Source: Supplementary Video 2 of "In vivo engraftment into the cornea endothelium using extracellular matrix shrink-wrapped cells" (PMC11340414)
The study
The authors grow corneal endothelial cells on 200 µm squares of extracellular matrix (ECM; laminin and collagen IV) on a polymer that dissolves on cooling. This releases small cell patches wrapped in ECM, called μMonolayers. They test how these behave when injected onto existing corneal endothelium, compared with single cells.

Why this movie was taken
To follow a μMonolayer live in culture, which was not feasible in an animal. Bovine μMonolayers were injected through a 30 G needle onto a low-density bovine corneal endothelial monolayer on a collagen I film and given 30 min at 37 °C to settle. Green: CellTracker Green, the injected cells. Red: CellTracker Orange, the existing monolayer. Purple: the patterned ECM. Single panel, top-down view of confocal z-stacks, one per hour; the printed clock runs from 0 to about 47 h. Scale bar 30 µm. No single-cell control is shown.

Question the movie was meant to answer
What happens over two days to the injected cells, their ECM and the monolayer beneath them, and when?

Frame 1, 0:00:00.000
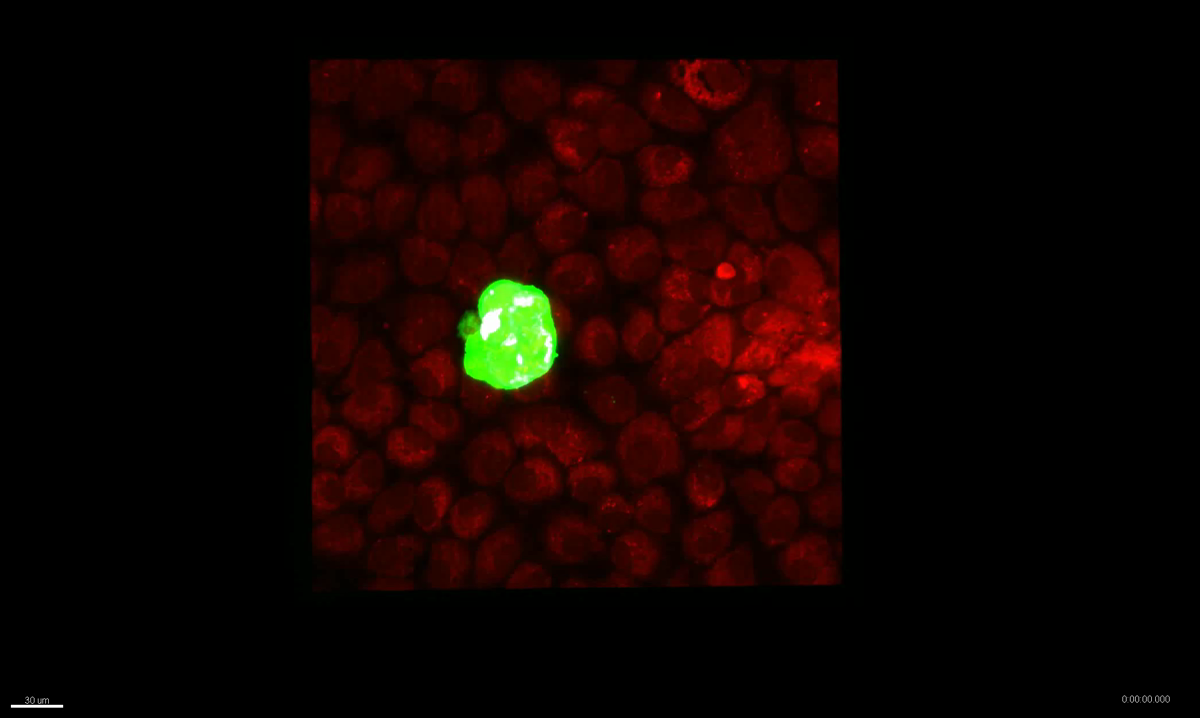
The corneal endothelium is a single cell layer that keeps the cornea clear by limiting fluid leakage from the anterior chamber and pumping ions, with water following, out of the stroma. Its cells divide very little in adult humans, so losses are covered by survivors enlarging and spreading. Injected cells could restore density, but they must attach to an intact layer whose exposed apical face offers few integrin ligands, then reach the collagen beneath and form junctions with their neighbours. The μMonolayer tests whether cells that keep their junctions and their own laminin and collagen IV do this better.

Here the resident CellTracker Orange cells form a broad, nearly continuous sheet; many are about 30 µm across, large as expected at low density. A brighter patch probably reflects uneven dye loading or piled-up cells. The μMonolayer is a compact, lobed cluster about 55 by 60 µm, but it is not flat: in the side view of the same experiment it stands more than 40 µm above the sheet and runs out of the top of the imaged volume. The 200 µm patch has therefore balled up. In the release recording, patches draw in to roughly 100 by 75 µm, probably under actomyosin tension, so tearing need not be invoked, though it is not excluded. ECM lies in discrete patches at several heights, as expected of a crumpled matrix still wrapped around and through the cells. The injected cells have not visibly spread or entered the sheet.

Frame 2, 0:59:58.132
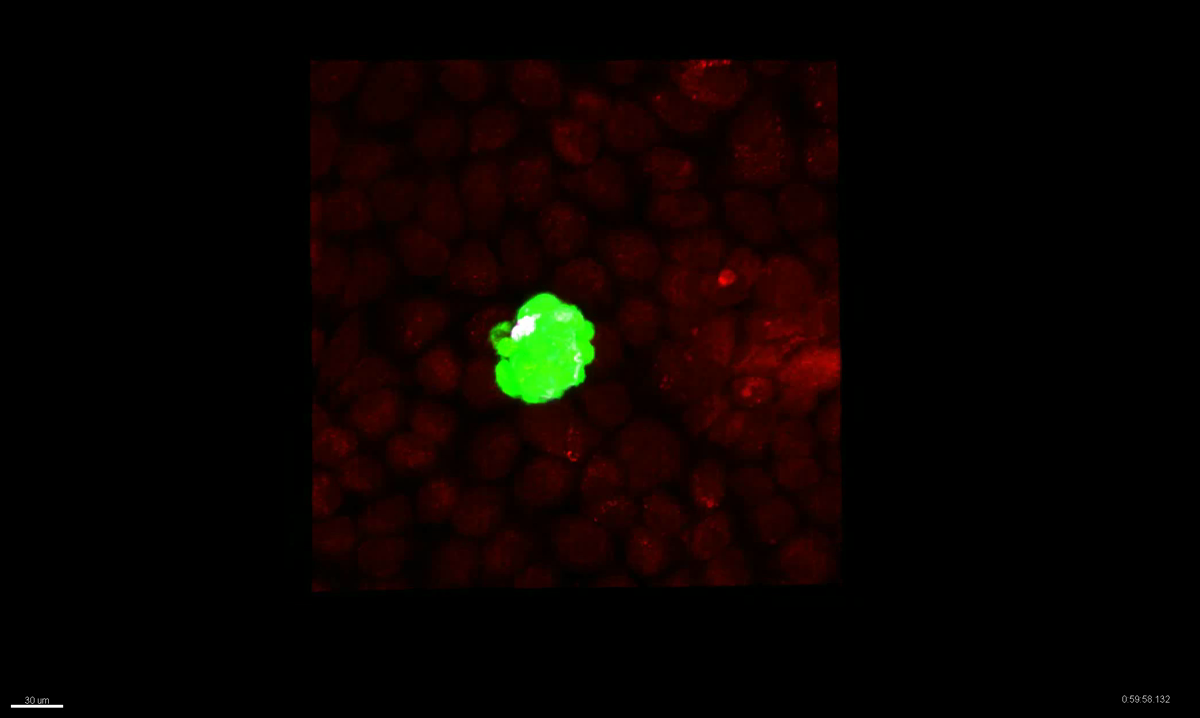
The μMonolayer is still loosely held and has not entered the sheet: it shifts about 20 µm across resident cells that themselves barely move, so this is real displacement over the monolayer. The brightest ECM patch, the ECM streak on the opposite edge and the dim cell at its side keep roughly the same arrangement, so the cluster slid as a unit rather than rolled. Weak, renewable contacts with the apical surface would allow this, whether the cells pull themselves along or medium flow nudges them; one step cannot separate these.

Its smooth edge has become scalloped with knobs of roughly 10 µm, either individual cells rounding out or large blebs driven by cortical contraction. The footprint is nearly unchanged, so spreading has not begun. The ECM patches look fainter, but CellTracker Orange in the residents falls by a similar proportion, to a little over half, in the same single step, so a change between scans or bleaching explains much of both; matrix loss or refolding need not be involved. The resident sheet shows no obvious new gap.

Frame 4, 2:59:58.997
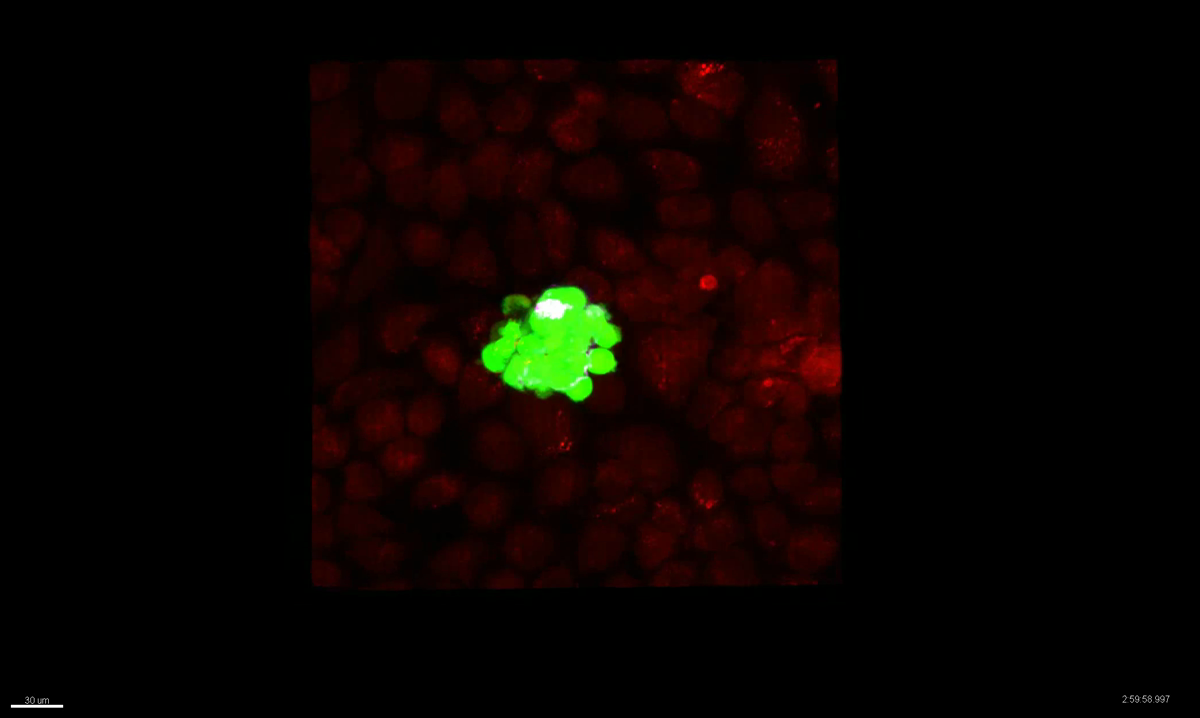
The μMonolayer is loosening from a compact ball into a cluster of distinct cells, widening by about 20 µm, to roughly 80 µm, while changing little in the other direction. This opening happens above the sheet: in the side view one flank bulges outward as an overhang well over 10 µm above the base, and the cluster is still too tall for the imaged volume. Cells are therefore coming away from the ball, not crawling over the residents. The marginal knobs have persisted and enlarged to roughly 15 µm, which favours whole cells over blebs, since blebs usually retract within minutes. Contacts between these cells and the core are probably yielding as tension relaxes or the cells pull outward.

ECM now lines the cleft between the core and several marginal cells, consistent with a folded matrix being exposed and perhaps still tethering them. The brightest patch stays with its neighbouring cells, and the dim cell has moved outward but remains close by.

The cluster's centre shifts only about 5 µm in two hours, suggesting firmer attachment, though calmer medium could do the same. The resident cells shift slightly and change shape, with no clear opening beside the cluster.

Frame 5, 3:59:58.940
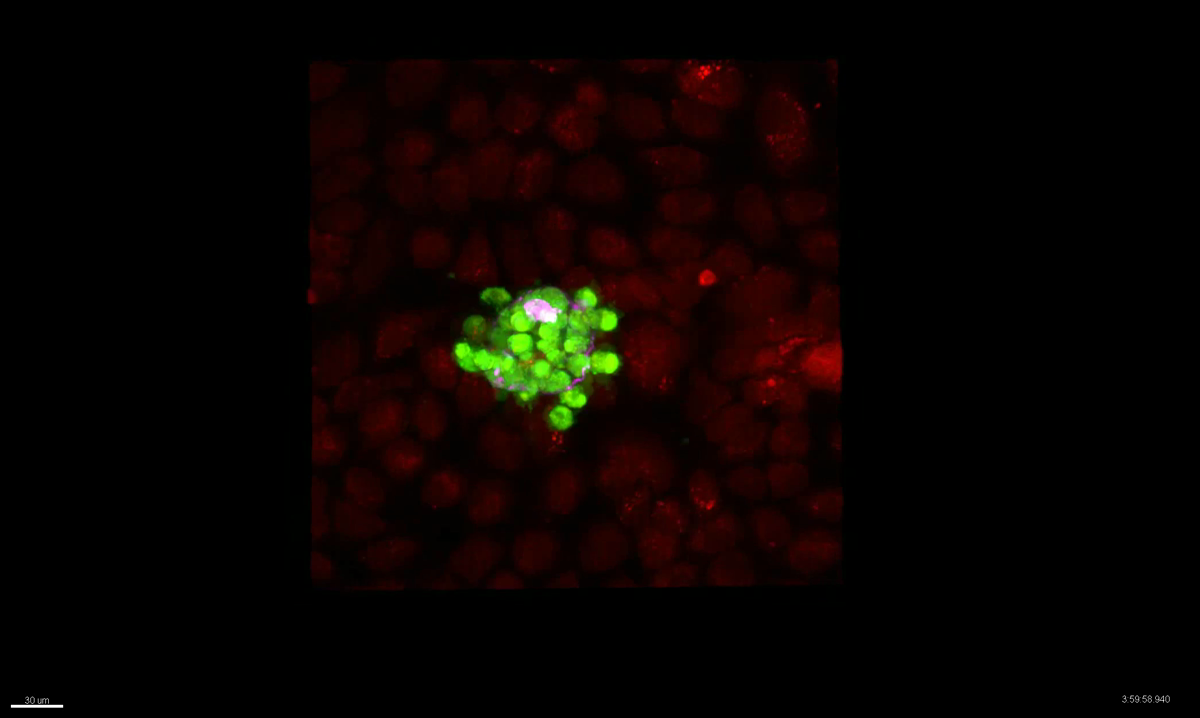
The injected cells are now moving outward and down, while their ECM stays behind. The cluster has grown from about 80 by 65 to 95 by 83 µm, mostly because cells on two sides advanced 10-20 µm and the dim cell moved farther out. In the side view the flank that overhung an hour ago now has round cells near the level of the base, so part of this growth is the ball slumping toward the sheet, not migration across it. ECM arcs still outline a core of roughly 58 µm, close to the starting cluster, with many cells outside them. This suggests that cells are emerging from a folded matrix shell that is not expanding with them, probably as their cell-cell contacts and contractile tension loosen.

CellTracker Green now resolves many rounded bodies about 10-15 µm wide amid dimmer material. Thinning cytoplasm or dye loss could contribute, but so sharp a drop may reflect imaging settings; the solid core in the last note was therefore at least partly signal saturation, and these cells may have separated earlier. Without flat margins, spreading remains unproven. Resident cells still form a sheet without a clear opening for integration.

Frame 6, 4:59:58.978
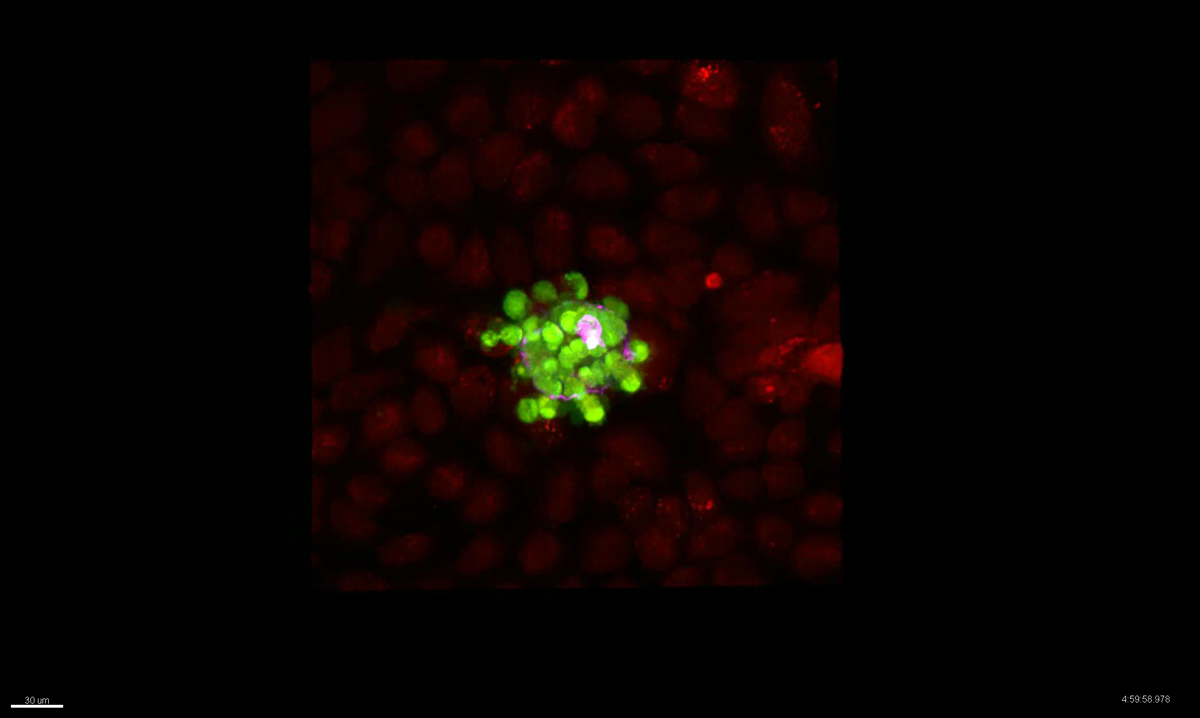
The μMonolayer is still mobile as one mechanical unit: it slides about 15 µm over the sheet while turning roughly 45-50° in plane. The bright ECM patch, the ECM arcs around the core and most outer cells turn by a similar angle, so the protruding cells are still tethered to the core, probably by remaining junctions or shared matrix. Had they individually gripped the collagen or fixed resident cells, they should have resisted this turn. The side view shows why the hold may be weak: the core is still a tall ball, resting on a small base where the bright ECM patch and a few cells meet the sheet. Uneven traction there could produce the turn, as could a nudge from moving medium.

This weakens my suggestion at 3 h that attachment had become firmer. Outward movement also nearly pauses: the ECM-bounded core remains near 60 µm and the whole cluster near 98 by 88 µm, with its outer cells still rounded.

The resident cells hardly move, and a sheet without an obvious gap reappears where the cluster had been. The injected cells had therefore left no lasting opening there.

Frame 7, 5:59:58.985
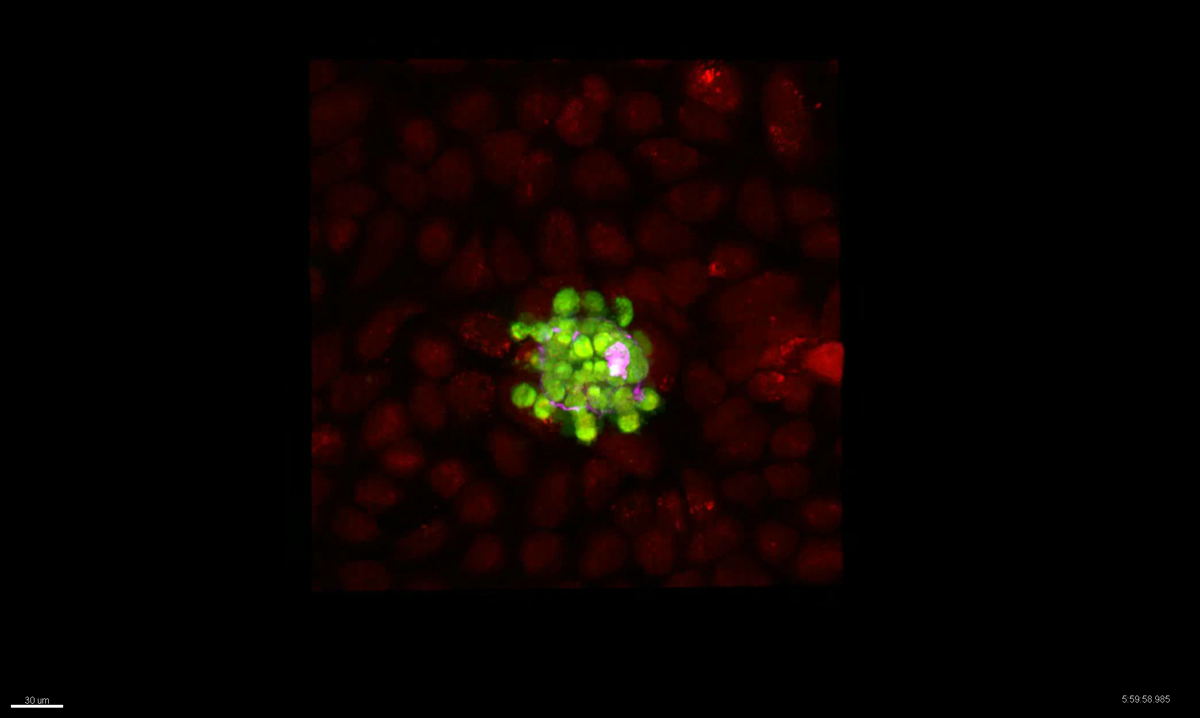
The μMonolayer is still unanchored to the sheet and still mechanically whole: it turns a further 25-30° and slides about 15 µm. The bright ECM patch, the ECM arcs and nearly every outer cell turn by similar angles and keep their spacing, so tethering within the cluster still outweighs grip on the cells below. Two successive turns make a single chance nudge less likely and fit uneven, renewable traction, although repeated medium movement could do the same.

The pause in outward movement continues. The cluster only looks narrower because its longest arm has rotated; the ECM-bounded core stays near 60 µm and the outer cells remain round. Small CellTracker Orange specks at the margin seem to travel with the cluster, perhaps resident-cell debris stuck to it.

The resident cells stay almost in place, and an intact, speckled cell reappears where the cluster has withdrawn, so they have not yet visibly made room for the injected cells.

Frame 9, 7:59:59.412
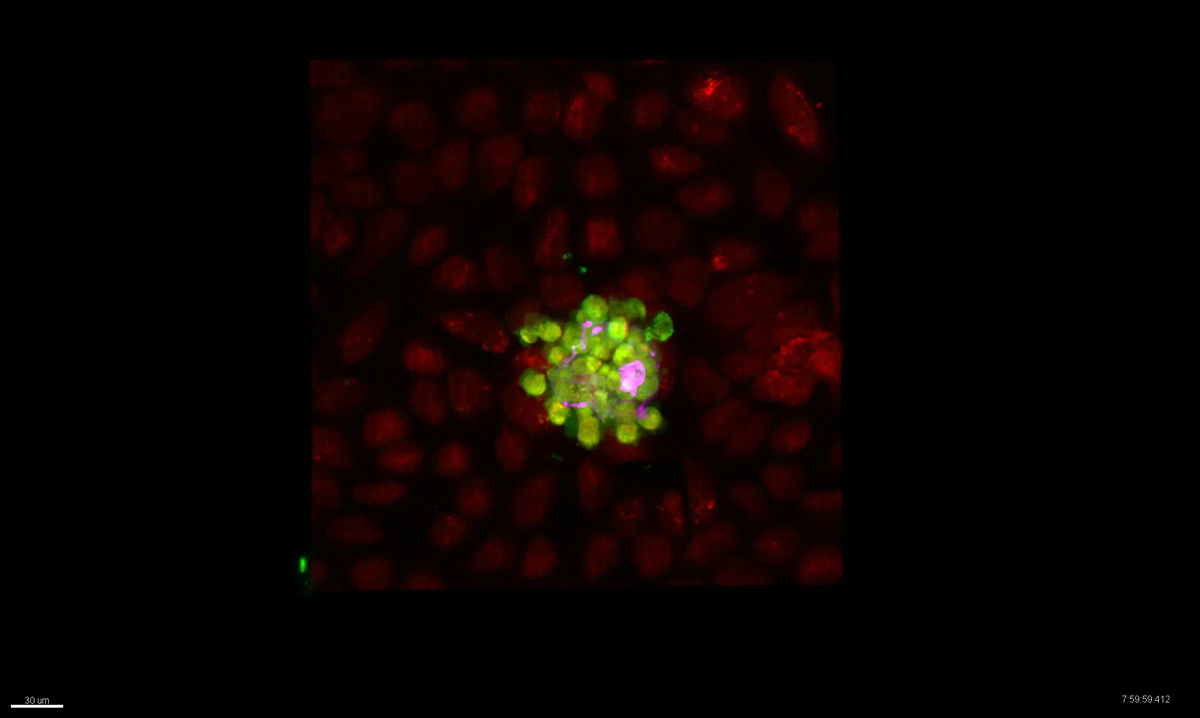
The μMonolayer is starting to subside while its travel over the sheet slows. Over two hours it turns only about 10-15° and its centre shifts roughly 10 µm, far less per hour than in the last two steps. In the side view one side of the tall ball has dropped into a lower heap, leaving only the other side reaching the top of the imaged volume. More cells may therefore be touching the sheet and resisting movement, although calmer medium would look similar.

This fits the view from above, where one side of the core becomes a broader, dimmer area in which separate round cells are harder to distinguish: the cells stacked there have probably slid down or off. The ECM arcs still bound this core, and the outer cells remain round. The dim, mottled cell moves several micrometres outward, and small CellTracker Green fragments appear beyond the cluster. Some injected cells may be shedding material, but the fragments' origin is not visible.

CellTracker Orange signal is rising inside the injected cells themselves: since 4 h it has gained about 40% while their CellTracker Green fell by about a fifth. Simple bleed-through should fall with the green dye, so uptake of dye shed by residents or rising autofluorescence is likelier. It does not show mixing, and resident cells still surround the cluster without clear integration.

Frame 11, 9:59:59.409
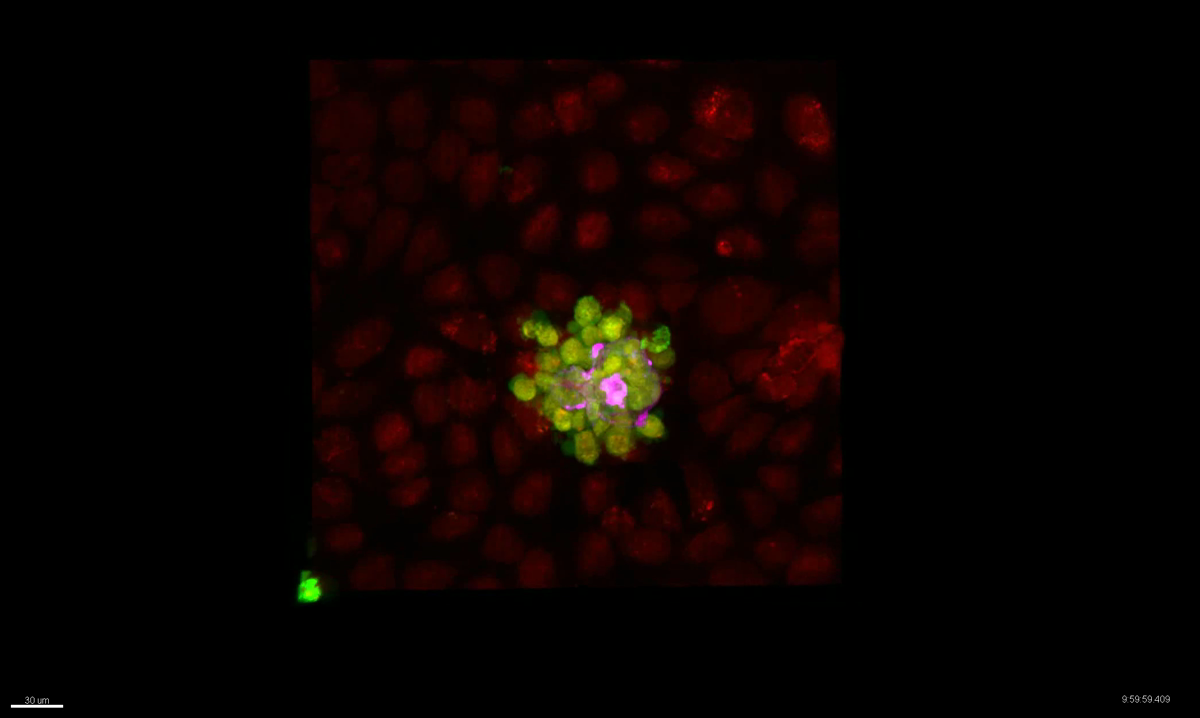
The μMonolayer is slumping from a ball into a low mound, and its matrix is sinking with it. In the side view its apparent height falls from about 46 to 40 µm, its top now lies inside the imaged volume, and the highest ECM comes down toward the base. The cells may be losing the tension that rounded the cluster or crawling down over one another; gravity may help.

This explains why ECM shifts relative to the outer cells in the view from above. The brightest patch shifts about 13 µm inward and another patch also moves toward the core, closing their separation from roughly 35 to 25 µm. Much of that may be the folding shell coming down rather than cells pulling matrix together, though integrin-based pulling could add to it. The dimmer lobes of the core look smoother and rounder, perhaps from closer packing.

The margin turns slightly, then partly back, while cells on two sides end 6-8 µm farther out; they remain round, without broad, flat edges. With travel largely stopped, a wider base may be adding restraint, although calm medium could contribute. Small CellTracker Green fragments disappear from beside the cluster while a larger one appears at the field edge, so loose injected material is probably drifting. The resident sheet still shows no opening at the cluster for integration.

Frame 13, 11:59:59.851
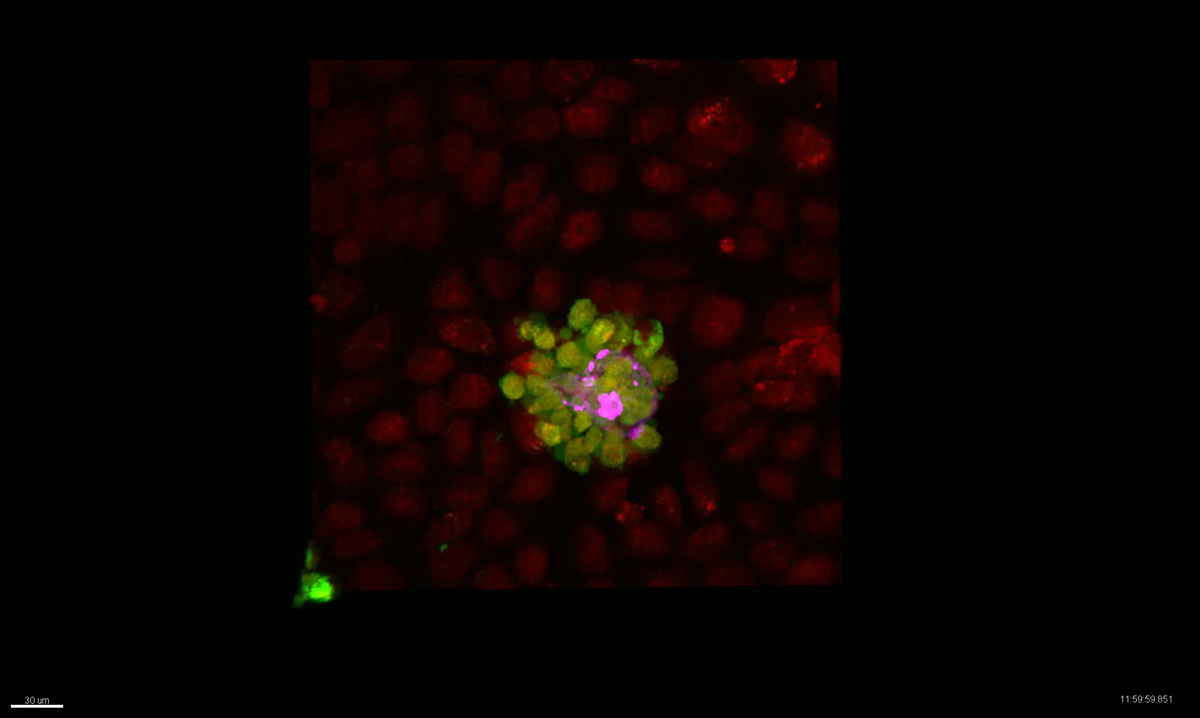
The mound settles further, and its base widens again. In the side view its apparent height falls from about 40 to 36 µm, while from above the cluster reaches roughly 103 by 102 µm, almost all of that gain in the second hour. Loss of height together with a wider base points to cells coming down from above, more than to cells flattening on the sheet. Cells on two flanks advance about 5-8 µm while the opposite edge stays nearly fixed. More cells fill the clefts there, some now oval or angular, with dim CellTracker Green between and beneath them; early flattening or new cell-cell contact could contribute, but most margins remain round.

The brightest ECM patch moves about 7 µm the same way, while a neighbouring patch stays nearly in place and breaks into smaller pieces. ECM near the top of the core also drops toward the base, so the matrix is probably refolding as the cells under it spread out. The dim, mottled cell draws inward and becomes crescent-shaped, either wrapping its neighbours or deteriorating.

Resident cells near the cluster still show no opening. A speckled resident cell a short distance away looks fragmented, possibly from stress or debris lying on it.

